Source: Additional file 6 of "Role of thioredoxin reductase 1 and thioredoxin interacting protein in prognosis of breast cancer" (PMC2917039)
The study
The authors relate RNA levels of two redox-control genes, TXNRD1 and TXNIP, to outcome in breast cancer patients, and use a human breast carcinoma cell line with a switchable oncogene to test whether ERBB2 influences these genes.

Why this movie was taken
It is part of the description of the cell model. MCF-7/NeuT cells carry a Tet-on system in which doxycycline (1 µg/ml in all experiments) switches on NeuT, an oncogenic version of ERBB2. The clip covers the first 3 days after induction. It is a single panel of living cultured cells, shown in green tones. The transfected plasmid is named pINSpBI-NeuT/EGFP, so green may include EGFP, but the paper does not say what the green reports or name the imaging mode. The printed clock appears to read minutes:seconds, from about 3 min to about 4313 min (roughly 72 h), about 10 min per distinct frame; each appears about twice. Scale bar 0.1 mm. No uninduced control is shown.

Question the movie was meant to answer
Does the appearance or behaviour of the cells change after NeuT is switched on, and if so, how and when?

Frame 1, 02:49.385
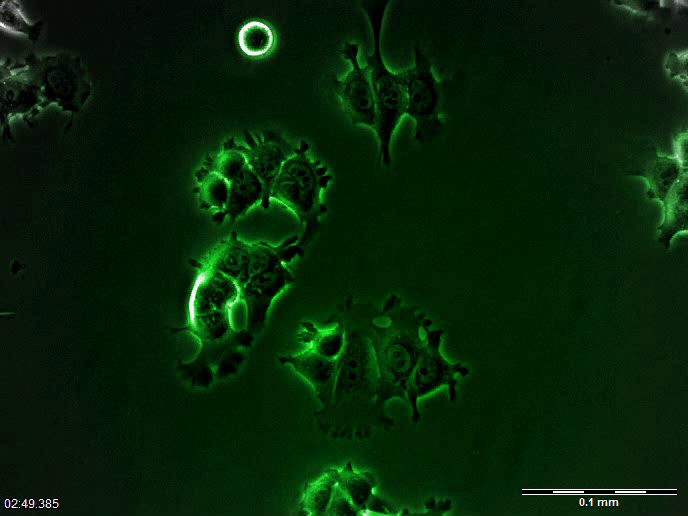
These are MCF-7 cells, a human luminal breast carcinoma line that is known to retain E-cadherin adhesion and normally grows as cohesive epithelial islands. Doxycycline lets the Tet-on transactivator bind its promoter and drive NeuT. In other work, NeuT's transmembrane mutation favours receptor dimerization, keeping the kinase active without ligand and feeding the Ras-MAPK and PI3K pathways, which can alter proliferation, adhesion and motility. The movie asks whether such changes appear over three days.

At about 3 minutes the cells are effectively at baseline, since transcription, translation and delivery of a receptor to the membrane should take hours. They sit in sparse islands of a few cells, joined along tight borders that in places enclose cell-free gaps. The cells are mostly well spread, with nuclei and nucleoli visible. Their free edges carry short, blunt, lobed protrusions, probably actin-driven, while junctional edges are smooth, so protrusion is concentrated where neighbours are absent. One cell in the upper group has a long tapered process, so some elongation exists before NeuT can act. A lone rounded cell is either in mitosis or poorly attached; one frame cannot tell. The bright rims look like phase-contrast halos, so the green cannot be read as EGFP expression here.

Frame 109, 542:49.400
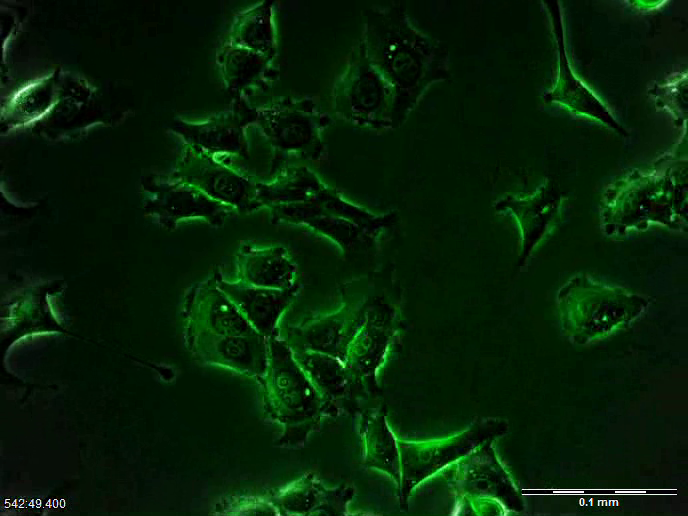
Over these nine hours the islands loosen and some cells begin to move as individuals. A cell at the edge of the lower island separates by about 4.5 h and travels roughly 0.1 mm, becoming spindle-shaped and then triangular. A second cell leaves the outer margin of the middle island between about 5 and 6.5 h; as its body moves away, a thin trailing process lengthens behind it and its bulbed end stays in place, which fits rear adhesions that release slowly. Cohesion is not lost: the bridge between the upper and middle islands thins and breaks, yet the middle and lower islands join and keep tight borders, so junctions are being remodelled.

The lone rounded cell was mitotic: it has cleaved by 0.9 h and two spread daughters replace it within 90 minutes. A cell of the upper island then rounds by about 3.8 h, splits into two rounded bodies at 4.7 h and flattens again by 5 h, a second clear division lasting about an hour.

NeuT protein could be accumulating by now, and Ras-MAPK signalling can promote scattering, but the first separations come early. Without an uninduced control, basal motility remains possible.

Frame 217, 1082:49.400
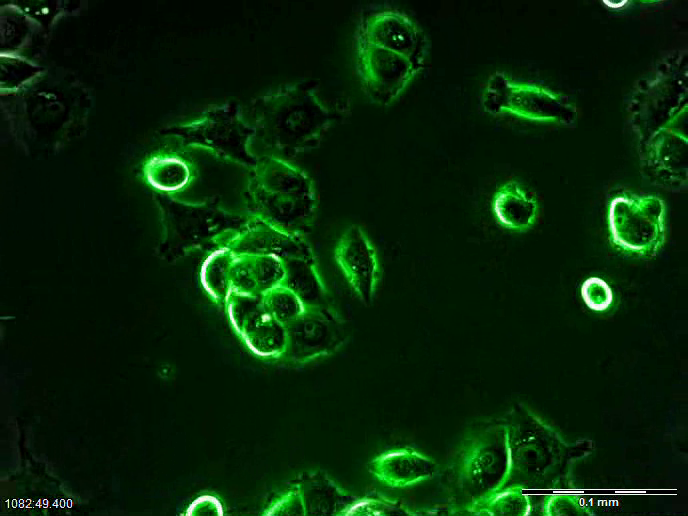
The cells are now pulling in from the substrate while largely keeping hold of one another. Between about 9 and 18 hours the lower island compacts: flat cells become domed, their halos brighten as they thicken, and they pack against tight shared borders. The change is gradual and patchy, since several neighbours stay flat with blunt protrusions. Traffic between groups runs both ways. One cell slips off the end of the upper group by about 10 h, touches the lower island at 11–12 h and lets go again to stay single. A triangular cell from the same group meets the island by about 16.5 h, and a neighbouring pair follows by 18 h, so scattering is not the main outcome.

Single cells also retract. A spindle cell beside the triangular one rounds by about 17 h. One at right rounds by 12 h and stays round for six hours without visible daughters, too long for an ordinary mitosis; it looks smaller at the end, so detachment or early death is possible. The left cell's tail leaves only a small remnant, consistent with slow rear release.

Strong ERBB signalling can loosen focal adhesions and raise actomyosin tension in other carcinoma cells. This timing fits NeuT accumulation, but stress or phototoxicity could also cause rounding.

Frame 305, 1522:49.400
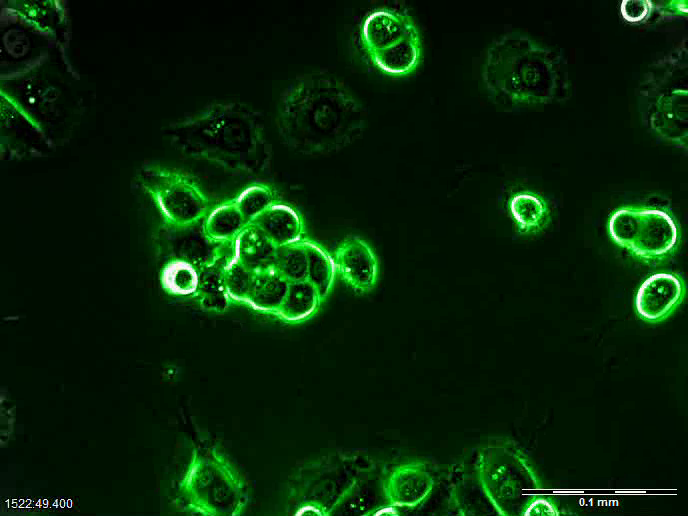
The cells are sorting into two states: most of the island gathers into a tight cluster of domes, while a minority spreads alone. Between about 18 and 25 hours nearly every cell in the island thickens behind a smooth outer edge, the pair above it domes too, and a free spindle cell shortens and docks at its side. Cell-cell adhesion plus cortical tension is probably overcoming grip on the substrate, so junctions outlast spreading.

Contraction is neither uniform nor one-way, which argues against general toxicity. The two flat cells above lose their link to the island and stay spread, a spindle cell at upper right flattens, and the sphere at the island's upper left spreads again into a teardrop by about 22 h.

At the island's left margin a flat cell rounds within about 20 minutes near 18.1 h, stays spherical for some 1.5 hours and cleaves into two equal bodies at 19.7 h, the course of an ordinary mitosis. Respreading is disturbed, though: bright blebs surround the pair by 20.5 h as a flat neighbour abruptly rounds beside them. At the end one bright sphere and a thin spread cell lie there. The identities blur, so blebbing after division or the start of a death are both possible.

The small round cell at right that I suspected of dying enlarges and moves, so it was alive.

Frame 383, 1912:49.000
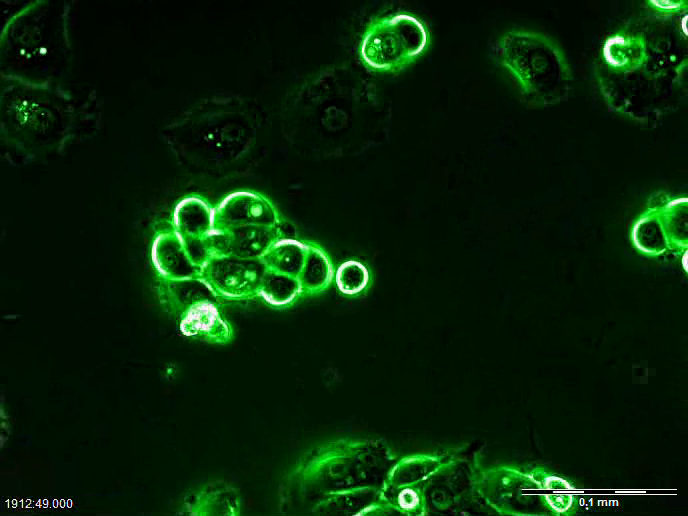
The island keeps tightening, and its margin shows opposite fates. The teardrop-shaped cell at upper left rounds for a second time by about 28.5 h and is packed into the cluster by 31 h, so rounding here comes before being drawn in, consistent with cortical tension plus retained junctions. The docked spindle cell on the far side also rounds and shrinks but stays a separate sphere, so contact alone does not guarantee incorporation. At far right, a pair and a single cell join.

At the lower left margin, the thin cell beside the round body shows a spiky spread edge, then contracts around 30 h. With the round body beside it, it becomes a lumpy, bright mass, probably death by blebbing.

Refractile globules enlarge inside several domed cells, perhaps vacuoles or intracellular lumina, though engulfed material is possible. The two flat cells above stay spread. In other work, NeuT can trigger premature senescence in MCF-7 cells, as does a constitutively active HER2 fragment (PMC4532141); flatness and vacuoles would fit, but do not prove it.

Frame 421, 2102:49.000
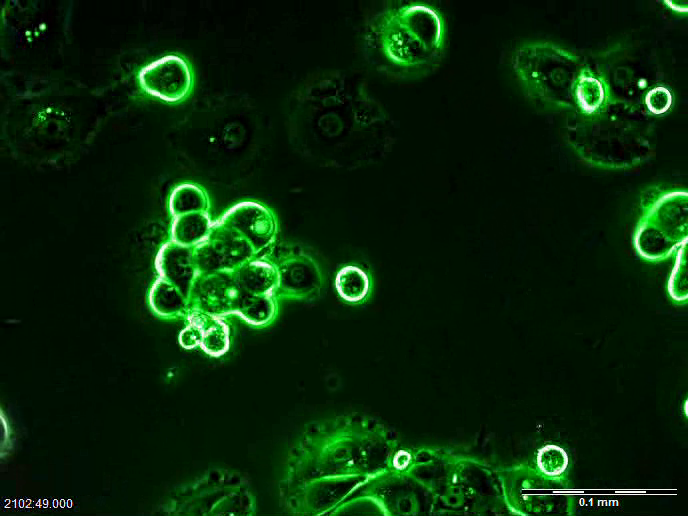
The island is changing from a compact cluster into a lobed one: its cells stay attached, but each rounds up more independently. At the upper-left margin two cells bulge outward into a stack joined by a short contact, and clefts deepen between other edge cells. Such clefts suggest that adhesion is losing ground to cortical tension, though this is inferred from shape alone. A flat cell at the lower-left margin domes as well.

Contraction is reversible, however. The cell at the island's right tip flattens again late in the interval, leaving the neighbouring sphere unincorporated, and the domed pair above regains a thin spread skirt. Cells in the bottom group remain broad and flat.

The lumpy mass below the island resolves into separate granular bodies, which favours apoptotic fragmentation.

A rounded cell enters from the left and shifts nearly 0.1 mm within 40 minutes, probably too fast for crawling, so it was likely drifting. It then settles near a process extended by the left flat cell and becomes angular, suggesting tethering or reattachment.

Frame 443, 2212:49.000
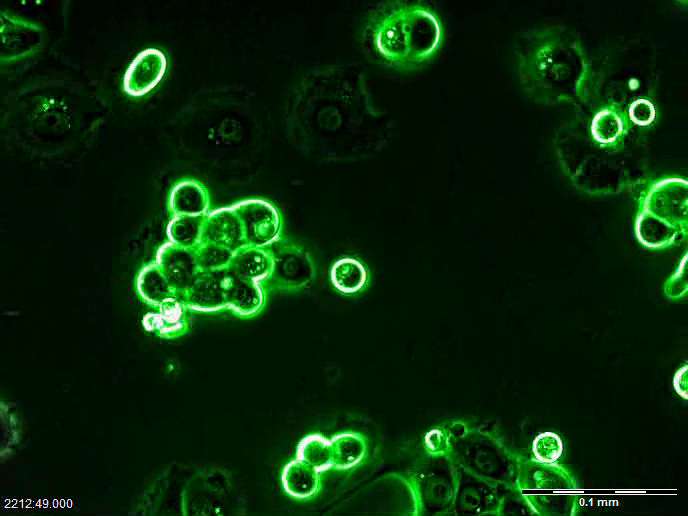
The contraction now reaches the bottom group, which I described as broad and flat, and it is abrupt. Its left part is still spread at 36 h; from about 36.2 h the broad cell there lifts its free edge and draws in to a sphere by about 36.9 h, leaving a faint footprint, while its neighbour domes alongside. A third, paler sphere appears on top of them within 10 minutes near 36.4 h. Both residents remain recognisable by their granules, so it was most likely a loosely held cell that drifted or rolled in. Rounding in about 40 minutes is too fast for new gene expression alone, and suggests slowly building tension or weakening adhesion that crosses a threshold. In HeLa cells, partial loss of adhesion triggers cortical contraction that frees the cell further and rounds it within minutes (PMC10165398). The cells to the right stay spread, so the switch is cell by cell.

The main island holds together. The granular bodies at its lower-left margin become brighter and more condensed, consistent with progressing death.

The drifted cell at upper left rounds into a smooth oval instead of spreading, and the flat cell's process extends, then retracts, weakening my suggestion of reattachment.

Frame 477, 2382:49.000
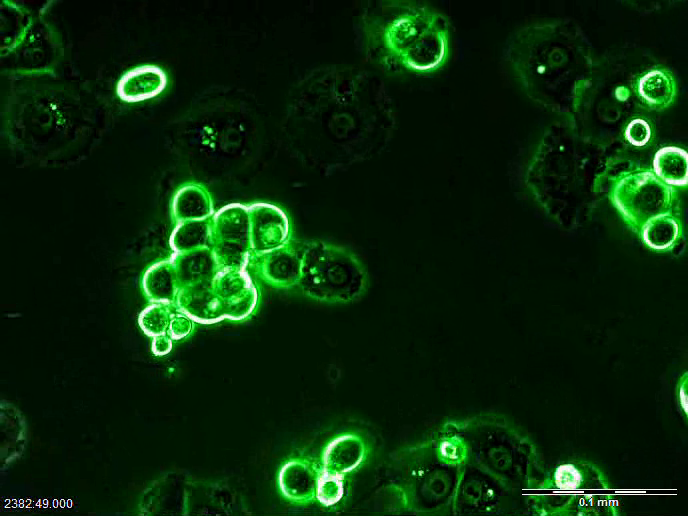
The contraction is proving reversible even in a fully rounded cell. The sphere that sat beyond the island's right tip for hours stays round until about 37.7 h, then within 40 minutes flattens, shows its nucleus and meets the tip cell, so my view that it would stay unincorporated was premature. It had kept its adhesion machinery, probably re-engaging integrins as cortical tension fell. If NeuT remains on, its activity does not fix one shape.

Rounded cells are also loosely held. In the bottom trio, the middle sphere rides over its left neighbour and then slips out beside it, as a small cell perched on others would. At upper right, a sphere deforms around 38.4 h, crosses the flat cells and rounds again, while the flat cell below it pushes out a ragged edge.

The granular mass at the island's margin becomes three smoother, round bodies, one cell-sized. This weakens my reading of steady condensation; late swelling or a surviving blebbing cell are both possible.

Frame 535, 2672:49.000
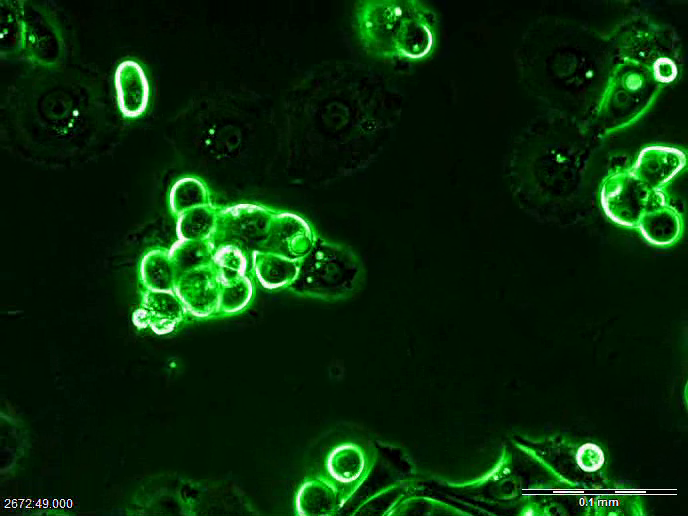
The contraction now takes a second form: some cells stay pinned at a few points and tighten between them instead of rounding up. In the bottom group's right part, flat cells draw in gradually from about 41 h and by 44.5 h form tapered arms with concave free edges, the shape expected when actomyosin tension pulls against retained adhesions. A flat cell at upper right likewise narrows into a thick spindle. Adhesion strength probably decides whether a contracting cell becomes a sphere or an arc.

Spreading still occurs alongside it: the granular upper-right sphere flattens by about 41 h, and the flat cells above the island stay flat, so the population remains mixed.

In the island, the tip cell I saw linked to the respread sphere domes by 42 h and a cleft isolates it from the cells below. One inner cell becomes bright and lumpy from 43 h, possibly dying. The lower-left bodies collapse into a bright, irregular mass again, favouring death over recovery. The large globule in the upper-right island cell persists sharply outlined, consistent with a vacuole or an engulfed cell.

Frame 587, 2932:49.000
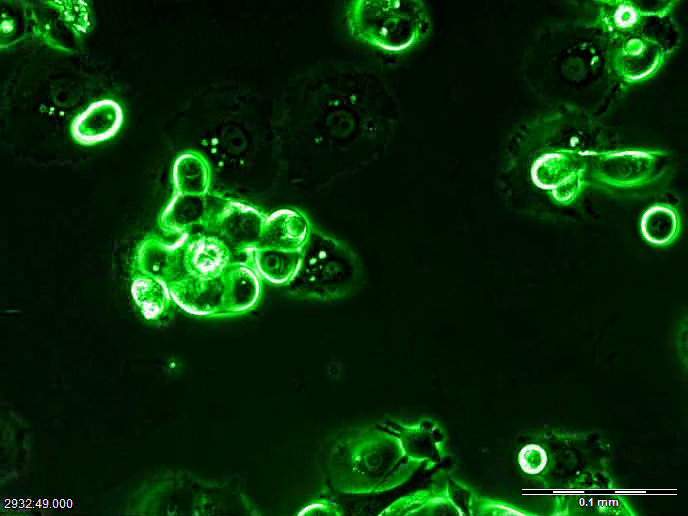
Contraction is now relaxing in some cells while it builds in others. In the bottom group, the upper sphere flattens gradually from about 46 h and shows its nucleus by 48 h. Its arc-shaped neighbours lose their long concave arm by about 47 h, probably as an adhesion gives way. One neighbour keeps a ragged margin until 48 h, then shrinks within 50 minutes to a small star trailing retraction fibres.

The right-hand trio separates: one cell is a free sphere by 46.7 h, while another stretches into a spindle over two hours beside a cell that stays round. The upper-left oval turns repeatedly without spreading, so it is barely anchored.

In the island, the lumpy inner cell becomes a coarse, granular ball, strengthening the case for death, perhaps with extrusion. At the lower-left margin, the bright bodies sit on a thin cell that rounds beneath or around them by 47.4 h; engulfment is possible, so I should not have treated the whole mass as one dying cell.

The two flat cells above accumulate refractile perinuclear granules, perhaps lysosomes or lipid droplets, compatible with senescence but not specific.

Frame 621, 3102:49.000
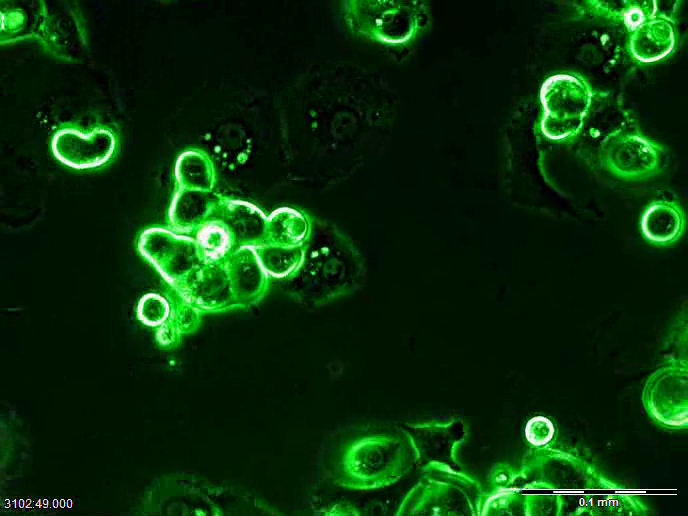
Contraction keeps switching on and off cell by cell. At the bottom, the small star I described pushes out again into a concave-sided sheet pinned at its corners, while its nucleated neighbour thickens. The flat cell at lower right pulls in more slowly: its edges begin to wrinkle near 50 h and it has domed by about 51.2 h, nudging the sphere beside it outward within 20 minutes. Gradual yielding of several adhesions fits this better than one abrupt release. At upper right, a cell domes into a two-lobed body as a concave flat edge appears beside it, and the spindle shortens to an oval.

At the island's lower-left margin, the bright mass resolves by 50.4 h into a smooth, cell-sized sphere and two small granular bodies. This makes my engulfment suggestion unlikely: the debris was probably clinging to a contracting cell. The granular inner cell tightens slightly into a bright, crisp ball near 50 h but is as broad as before by 51 h, so apoptotic condensation is not established and a rounded living cell remains possible.

The upper-left oval lengthens and bends into a kidney shape. One-sided furrowing is possible, but no daughters separate, so uneven cortical tension fits equally well. The two flat cells above the island remain spread, still without dividing.

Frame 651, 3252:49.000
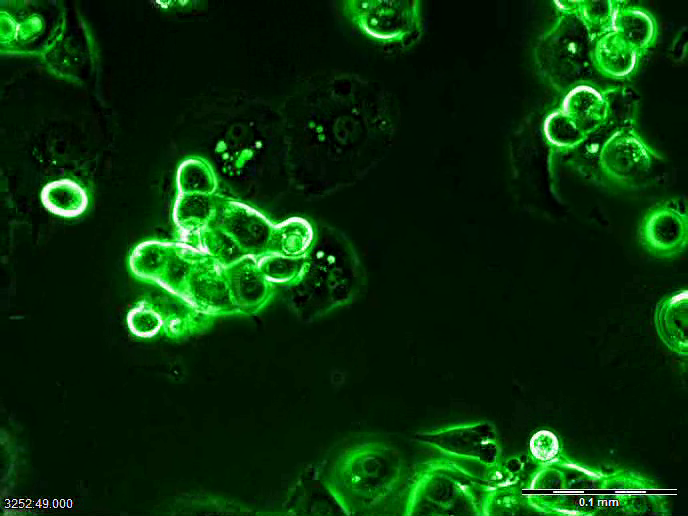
Tension keeps being redistributed, and cells that are held loosely are pushed about by it. The upper-left kidney-shaped cell fills in its notch between about 52.5 and 53.5 h and becomes a smooth oval without producing daughters, so my furrowing suggestion loses to uneven cortical tension in a loosely anchored cell.

In the island, the bright ball keeps its crisp outline until about 53.4 h, then slides more than 10 µm into the cleft between the upper and left lobes, uncovering a thin, intact-looking cell where it lay. By 54.2 h it is wedged there with a coarse, granular outline, still about cell-sized. Its neighbours probably squeezed it aside as they contracted, and the island shifts it without breaking apart. Whether it is alive or dying cannot be told. The tip cell bulges out on a neck, its globule still sharply bounded.

At the bottom, the star becomes a long wedge by 52.5 h, with a tapered tail and a broad, ragged end. This suggests polarized protrusion, though it barely travels. Its nucleated neighbour flattens again. At upper right, the two-lobed body resolves into two touching spheres, either adjoining cells rounding separately or a late division.

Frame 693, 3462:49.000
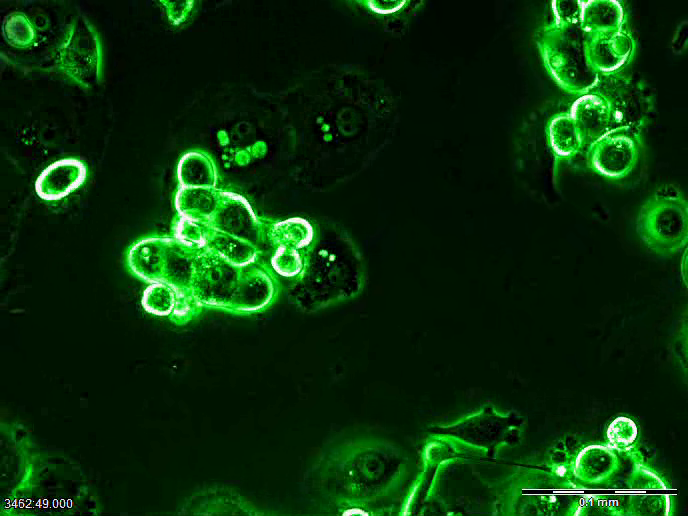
The cells are now tightening in some places and letting go in others, with vesicle remodelling alongside. In the island, the lower lobe's separate bulges settle behind one smooth contour, while the tip cell and the oval below it become two small, bright rounded bodies as a cleft opens, so cohesion strengthens inside and weakens at that edge. The displaced bright body stays wedged in its cleft, and the lower-left sphere ends pressed against the island.

In one flat cell above, scattered perinuclear granules give way over about three hours to fewer, larger round globules, suggesting fusion or swelling of lysosomes, vacuoles or lipid droplets. In a flat cell at far upper left, clustered bright bodies likewise give way by about 57 h to one oval body broader than the nucleus, too large for an ordinary lysosome; a giant vacuole or an engulfed cell would fit. The tip cell's globule loses its sharp boundary by about 56 h.

At the bottom, the right-hand cells shift about 50 µm, carrying the perched sphere. A long straight strand remains, probably a tether or retraction fibre under tension. At far right a sphere flattens and shows its nucleus, while an upper-right cell domes.

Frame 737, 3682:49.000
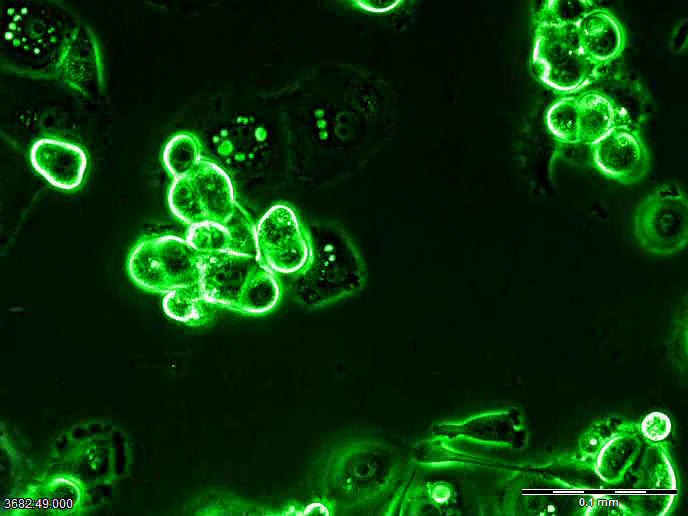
The cells are now breaking up large intracellular globules, reversing the coarsening I described. In the flat cell above the island, a few big globules become many small ones around the nucleus between about 58.4 and 60 h, and by 61.4 h some are larger again. In the upper-left flat cell, the single body, roughly 20 µm across, bends at 59.2 h and within 10–20 minutes is a cluster of scattered globules. Such repeated fusion and fission fits endolysosomal vacuoles better than lipid droplets, and fragmentation of an engulfed cell's vacuole is possible in the second case. The two events fall within about an hour of each other, yet the adjacent flat cell changes little, so a field-wide osmotic shift is unlikely. Light damage stays open, since in other cells reactive oxygen species promote lysosome fragmentation (PMC8610251).

In the island, the two small bodies at the right tip press together and share one smooth contour by 60.7 h, their inner border fading by 61.4 h. Compaction is likeliest; overlap, engulfment or fusion are possible. The upper lobe smooths similarly, so the cohesion I saw failing at this edge is restored.

The upper-left oval notches near 60 h and fills in again without dividing. At the bottom, the bent arm collapses into long strands, probably still anchored.

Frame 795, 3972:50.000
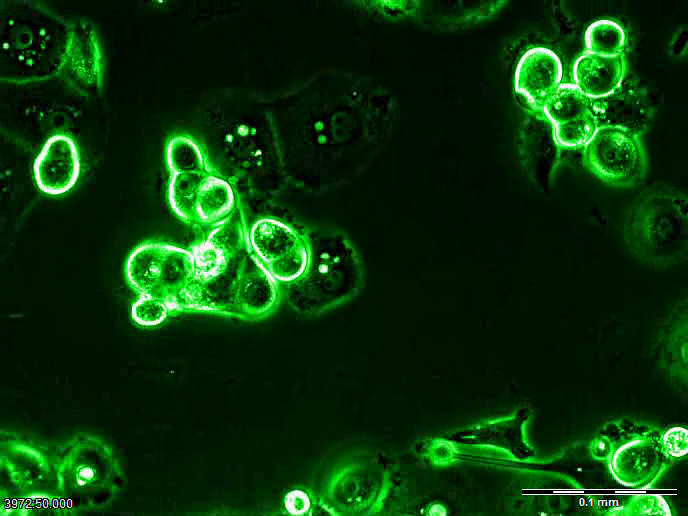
The island is coming apart into individually rounded cells without actually scattering. In its upper lobe, a dim border between two cells sharpens from about 63 h, and by 66 h the right-hand cell stands out as a smaller, bright sphere overlapping its neighbour, so cortical tension is again winning locally over adhesion. At the right tip, the inner border returns by 63 h, which makes the fusion I raised unlikely. The upper-right cluster likewise resolves into separate beads by about 65 h.

Relaxation occurs alongside this: the island's lower right cell thins and loses its bright rim by 66 h, its edge drawn into a taut line, and the far-right cell flattens.

The body wedged in the cleft grows over about three hours from a small, two-lobed form into a coarse, lumpy ball about 25 µm across. Breakdown of a corpse should leave smaller pieces, so a whole cell rounding up on top of the others is likelier, though swelling in a dying cell is possible. The lower-left sphere loosens from the island's margin and shifts outward, still tethered. At the bottom, the collapsed arm gathers into a small knob still joined by straight strands, showing that its anchors hold under tension.

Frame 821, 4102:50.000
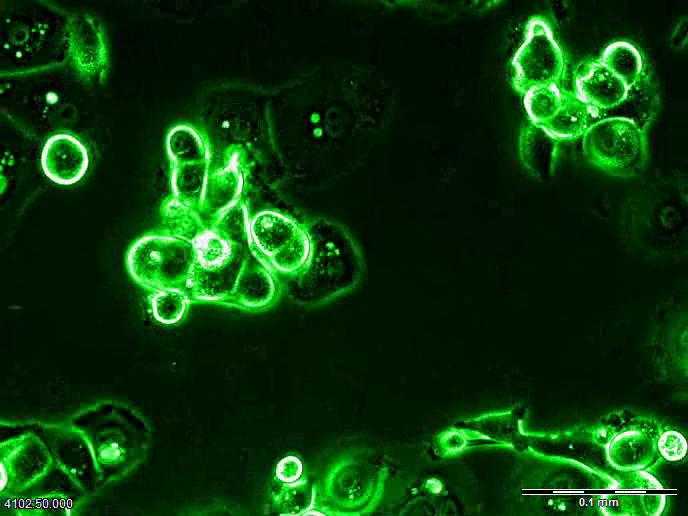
The cells are re-extending protrusions, and one completes a full spread-and-contract cycle in about two hours. In the island's upper lobe, the bright sphere becomes angular by 66.5 h, pushes out a knob by 67 h and fans into a thin, ragged sheet by 67.7 h, then pulls back to a pointed arm by 68.4 h. My view that tension was winning there described only one phase of a cycle, probably shifting between protrusion and actomyosin contraction. At lower left, cells flatten with a ragged front and sharp, straight shared borders, so spreading and adhesion coexist.

A granular body appears between the island's upper and left lobes at 68.4 h, after granularity crossed the left lobe, perhaps a cell crawling over or under it. The lumpy cleft body takes on a rounder rim without fragmenting, so its breakdown remains unproven.

Perinuclear globules become fewer in two flat cells but smaller and more numerous in another, consistent with asynchronous endolysosomal fusion and fission.

